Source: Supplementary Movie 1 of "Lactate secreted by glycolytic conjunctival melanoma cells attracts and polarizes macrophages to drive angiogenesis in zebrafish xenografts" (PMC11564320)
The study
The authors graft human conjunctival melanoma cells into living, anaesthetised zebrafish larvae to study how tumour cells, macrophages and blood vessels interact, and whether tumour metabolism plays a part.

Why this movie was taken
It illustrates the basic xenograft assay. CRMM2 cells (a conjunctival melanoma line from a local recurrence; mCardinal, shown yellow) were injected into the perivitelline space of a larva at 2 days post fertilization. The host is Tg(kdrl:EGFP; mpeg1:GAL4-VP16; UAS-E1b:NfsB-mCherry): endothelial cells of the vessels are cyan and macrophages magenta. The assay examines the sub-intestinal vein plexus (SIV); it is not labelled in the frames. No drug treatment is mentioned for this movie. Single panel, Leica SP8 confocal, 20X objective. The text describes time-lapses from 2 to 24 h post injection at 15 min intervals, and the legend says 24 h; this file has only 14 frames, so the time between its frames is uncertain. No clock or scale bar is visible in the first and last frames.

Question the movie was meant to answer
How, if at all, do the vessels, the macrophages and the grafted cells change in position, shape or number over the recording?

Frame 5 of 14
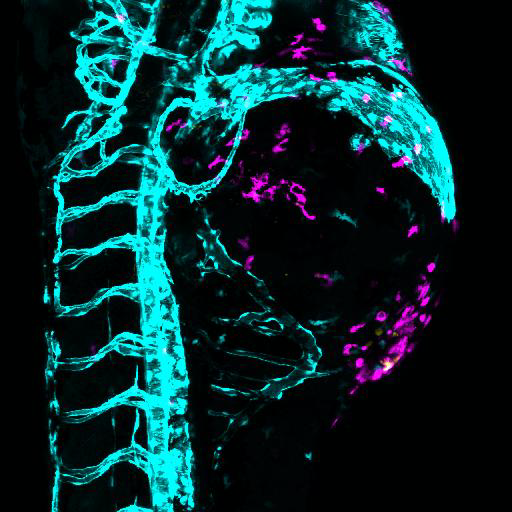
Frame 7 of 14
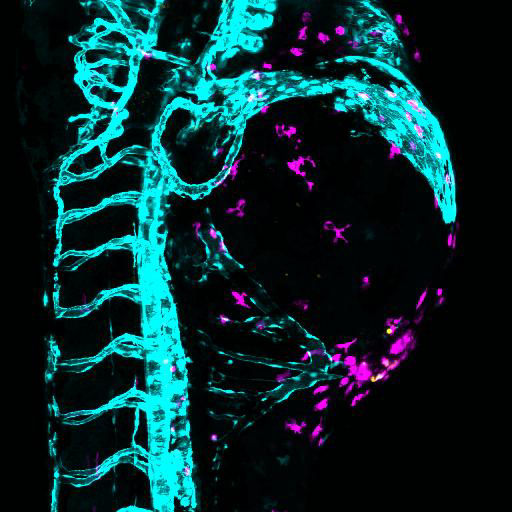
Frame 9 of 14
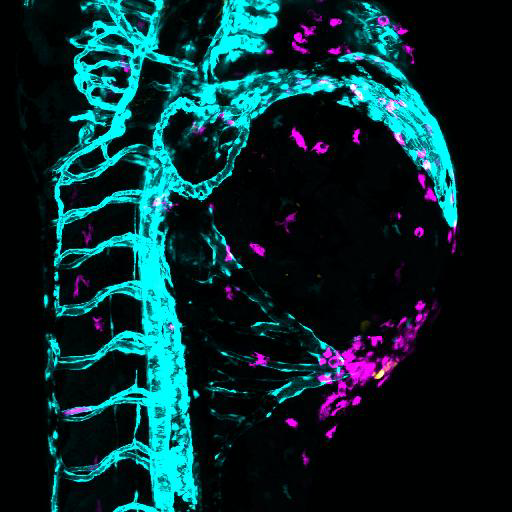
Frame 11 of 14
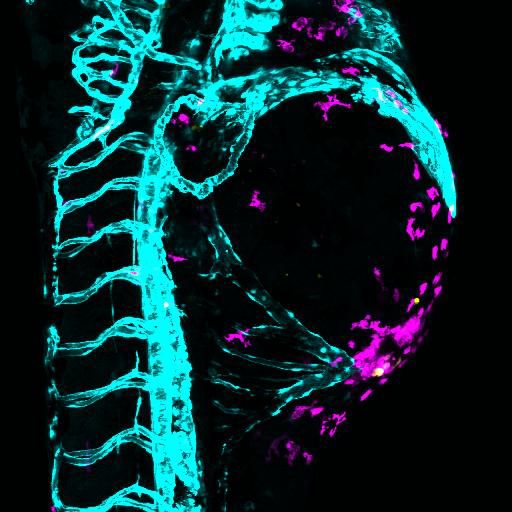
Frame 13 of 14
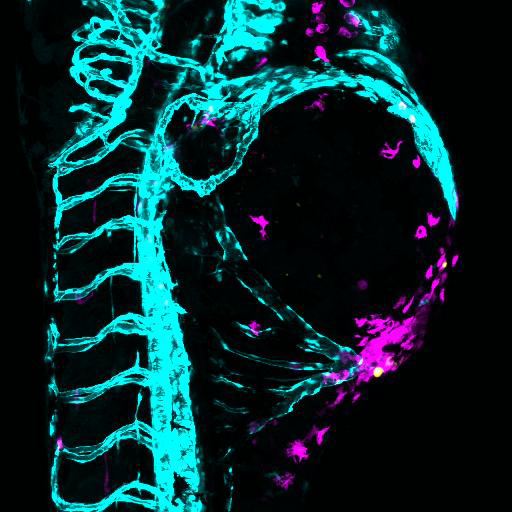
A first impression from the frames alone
A macrophage lies along one intersegmental vessel for three frames and shifts toward the aorta. Frames: an elongated macrophage signal matches the course and width of one intersegmental vessel in frames 8 and 9. By frame 10 it lies further ventrally on the same vessel and is shorter, and by frame 11 it has gone. Another macrophage overlaps a more anterior intersegmental vessel near the axial vessels in frame 11. Known: blood-borne cells normally cross such a vessel in seconds, so if this is one cell it must be adherent, crawling inside the vessel, or wrapped around it. Inference: macrophages may use trunk vessels as tracks, or re-enter the circulation, while the graft is being attended. The notes treat macrophages only at the yolk and graft. A different cell in each frame, or overlap in depth, remains possible.

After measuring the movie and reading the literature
Macrophage lingers along a trunk vessel
In one grafted zebrafish larva, one rod-shaped macrophage signal fits along a small trunk blood vessel for three frames and is further down it in the last, most likely an ordinary macrophage crawling on or inside that vessel, and this flat-projected movie cannot say which.

Whether this macrophage was inside the vessel, on it, or merely in line with it cannot be tested here: the movie is flattened, slow, and the only one in the paper. What follows rests on 1 cell in 3 frames and 1 possible second cell in 2 frames.

Macrophages in a zebrafish larva wander through muscle and skin and often cross the intersegmental vessels, which climb between muscle blocks. The first reader picked out one lying along such a vessel while others gathered at the graft.

The picture holds. In frames 8, 9 and 10 a rod-shaped magenta body occupies the dorsal half of one vessel and is absent in the other frames. Its colour in frames 8 and 9 is that of macrophages. It overlaps the vessel best at zero shift in 3 of 3 frames and travels with it as the fish drifts. Its brightest line lies between the two vessel walls in 22 of 30, 25 of 25 and 9 of 9 columns. It is still from frame 8 to 9, about 15 px further ventral in frame 10, and gone in frame 11. A second body on another vessel is also further ventral one frame later.

Some measurements weaken this. The same shapes dropped at random in the trunk fit a vessel in 1.4-6.7% of placements, with 22-25 detections to choose from, and only 5 of 7 dorsoventral objects lie on a vessel, three of them this cell. One fit could be luck; two positions on the same vessel are less easily so. Close association is therefore likely (about 80%), not proven.

The lumen is possible, but the outer surface is at least as likely: in injured larvae macrophages were filmed climbing these vessels on the outer face (PMC7604347). Re-entry into blood and any link to the graft are untested, and trunk macrophages also appear in vehicle panels.

The passages read in the paper do not discuss this, and Figs 2, 3 and 6 show only end points. Yet the cell is in Fig. 1b. The CRMM2 12 hpi panel carries the macrophages of movie frame 10 about 10 px beside the vessels, and composites of frame-10 macrophages with vessels of about frames 5-8 resemble it. By eye, that panel seems to combine different moments and should not be used to judge contact. Its labels suggest frames an hour or more apart.

Overall: a real signal, probably a further example of known vessel-guided movement. Optical sections would settle its side of the wall.

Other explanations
1. Chance overlap in depth with an interstitial or skin macrophage, or different cells in successive frames (about 17%). FOR: flattened stack, long intervals, chance fit 1.4-6.7% per placement with 22-25 detections, 2 of 16 body-axis macrophages also covering a vessel. AGAINST: two positions on the same vessel with a similar rod shape.
2. Channel misregistration or mixed time points in the movie (under 3%). FOR: Fig. 1b at 12 hpi shows these macrophages about 10 px off the vessels. AGAINST: zero-shift peak in 3 of 3 frames despite drift; vessels of about frames 5-8 with frame-10 macrophages resemble the published panel (by eye).
3. Tumour cell, or mCherry in endothelium (under 3%). AGAINST: added red plus blue in frames 8-9, transient and displaced.
4. Re-entry into the circulation, or patrolling linked to the graft: untested. Disappearance in frame 11 fits leaving the vessel in any direction or being hidden by saturated axial vessels.
5. A macrophage or debris stuck in an unperfused vessel (part of the lumen share): flow cannot be seen.

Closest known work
NEAREST: PMC7604347 (opened). In larvae with heart or tail injury, macrophages and neutrophils use trunk vessels as routes; Fig. 5F shows a macrophage migrating up an intersegmental vessel, and the authors state that cells move along the abluminal surface rather than inside. Circulating macrophages rose 6 h after tail cut. Same: cell type, vessel, hours scale, similar age. Differs: injury rather than xenograft; up rather than ventral. Left as new: only the xenograft setting and the ventral direction, in 1 cell; a luminal position would be new against that paper but is not shown.
PMC12916771 (opened): perivascular macrophages mediate wound-induced vessel permeability; no tracking along these vessels in the passages read.
PMC5493593 (opened): macrophages near trunk vessels counted and linked to DLAV sprouts; no crawling along intersegmental vessels in the passages read.
PMC7411039 (opened): grafted breast cancer cells crawl through intersegmental vessels from the DLAV to the tail; same vessel and direction, but tumour cells.
PMC6307908 (opened by keyword): macrophages in xenograft angiogenesis; no intersegmental-vessel passage found.
PMC8485030 (abstract only): mammalian patrolling monocytes crawl inside vessels.

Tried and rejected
Drift, repeats: adjacent-frame differences 13-25 grey levels, smooth drift corrected. Tumour identity: rejected from colour. Channel offset in the movie: rejected by the shift test for cell 1; uninformative for the second event in frame 11. My own earlier claim that all long dorsoventral objects lie on vessels: withdrawn as dependent on the length cut; 5 of 7 without it. Chance placement: not rejected for a single frame. Vessel widening: wall spacing changes by no more than about 1 px. Artery or vein, flow and physical speed: not attempted, since the axial vessels are saturated and scale and interval are uncertain.

